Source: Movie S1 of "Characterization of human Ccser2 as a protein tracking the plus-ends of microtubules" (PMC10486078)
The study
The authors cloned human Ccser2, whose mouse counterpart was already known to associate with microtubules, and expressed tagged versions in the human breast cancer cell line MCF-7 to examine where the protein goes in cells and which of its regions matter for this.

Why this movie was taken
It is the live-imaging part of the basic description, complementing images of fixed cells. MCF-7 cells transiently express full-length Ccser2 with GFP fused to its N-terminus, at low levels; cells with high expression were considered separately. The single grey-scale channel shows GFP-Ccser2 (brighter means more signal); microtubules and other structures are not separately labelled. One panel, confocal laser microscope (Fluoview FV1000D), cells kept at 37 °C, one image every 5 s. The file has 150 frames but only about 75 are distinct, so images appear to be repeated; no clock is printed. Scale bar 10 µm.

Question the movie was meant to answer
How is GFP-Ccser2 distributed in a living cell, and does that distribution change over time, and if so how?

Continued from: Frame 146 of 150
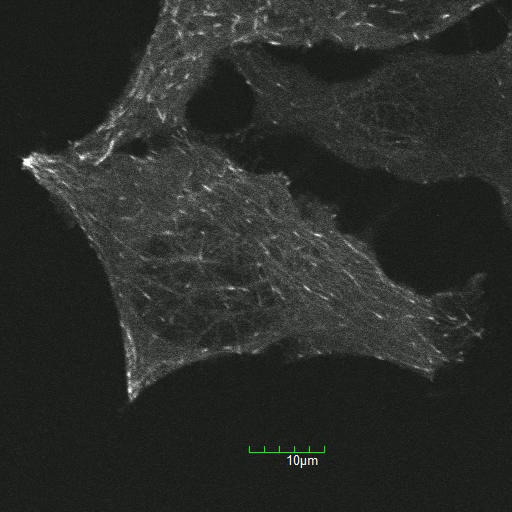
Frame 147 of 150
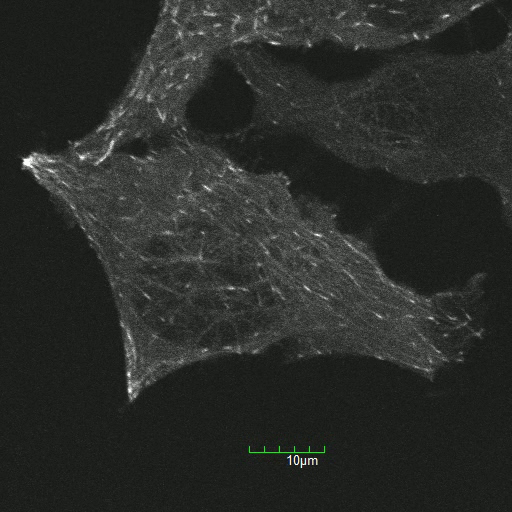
GFP-Ccser2 shows no real change here: every dash, faint filament and corner accumulation matches the previous frame, down to the bright points along the lower pointed corner. Since ends elsewhere in this movie advance about 1 µm per image update, such complete stillness across all the cells is almost certainly the same acquisition repeated, not a network-wide pause in microtubule growth or Ccser2 binding. It therefore adds no evidence on whether the crosswise line over the nucleus is a stable lattice-bound stretch or a filament briefly in focus, nor on whether the end at the contact with the upper cell has stalled.

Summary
These MCF-7 cells keep GFP-Ccser2 in one overall pattern for about 2.4 min while its parts turn over within seconds. The file holds 30 distinct images, nominally 5 s apart, each shown five times. The protein forms 1–2 µm dashes and fainter long filaments over a diffuse cytoplasmic pool. The scaffold is probably microtubules, though they are unlabelled.

Many dashes behave like tip trackers on growing plus ends, binding new polymer and leaving as growth stops. Over the nucleus, one slanting filament's end advanced at about 0.2 µm/s toward the lower margin during the first 30 s, dimming as it neared it. A second filament, with the opposite slant, did the same between about 30 and 55 s and left a faint line that later broke up. Another end ran along a crosswise filament to the outer concave edge (60–95 s), and one grew from the notch into the arm (90–110 s) before losing its mark.

Moving dashes ran away from the nucleus two to three times as often as toward it; one clear exception crept inward at about 0.12 µm/s. The left corner stayed bright throughout and the lower corner remained enriched, but the arm's lower corner faded by about 80–110 s, then brightened again. Cell outlines barely changed.

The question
This movie answers partly. GFP-Ccser2 lies on filaments, with short bright dashes, weaker long lines and enrichment at corners (frames 1, 26, 56, 106 and 147). The distribution clearly changes: dashes appear, advance, dim and vanish between images, while the overall pattern persists. The best-followed advances, in frames 6–31, 36–56, 61–96 and 91–111, fit tracking of growing microtubule ends at about 0.2–0.25 µm/s. Microtubules in other MCF-7 cells grow at about 0.27–0.31 µm/s and also pause [PMC2885362, PMC6098095]. The mouse protein is enriched at growing plus ends and weakens when they pause or shorten [PMC9974511].

That interpretation is likely but unproven here. There is no microtubule or EB1 marker, many dashes move about their own length per image, others are slower or stationary, and bending through focus can mimic growth or loss. Frame 147 repeats an acquisition and adds nothing.

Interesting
1. Long crosswise filaments recur at nearly the same places over the nucleus in frames 1, 26, 56, 106 and 147, and bright ends travel along them. Ccser2 may also bind a long-lived subset of microtubules or bundles. Confidence is moderate, as replacement along the same track is possible. Test: co-image tubulin at faster rates and several focal depths, stain acetylated tubulin afterward, and photobleach the lines.

2. The left corner stays strongly enriched although single ends lose signal at other edges and the arm's lower corner comes and goes. Crowded ends may replace one another there, or Ccser2 may bind a cortical partner. Enrichment is certain, its cause unknown. Test: photobleach the corner, co-label EB1 and adhesions, and add nocodazole.

3. Some dashes stay put while others advance; one in the upper central cell held its place for about 25 s and then faded. Paused ends, lattice patches or non-microtubule deposits could explain this. Confidence that some are stationary is high, but their nature is unknown. Test: co-image EB1 and tubulin, and see whether low-dose nocodazole, which suppresses growth, removes only moving dashes.

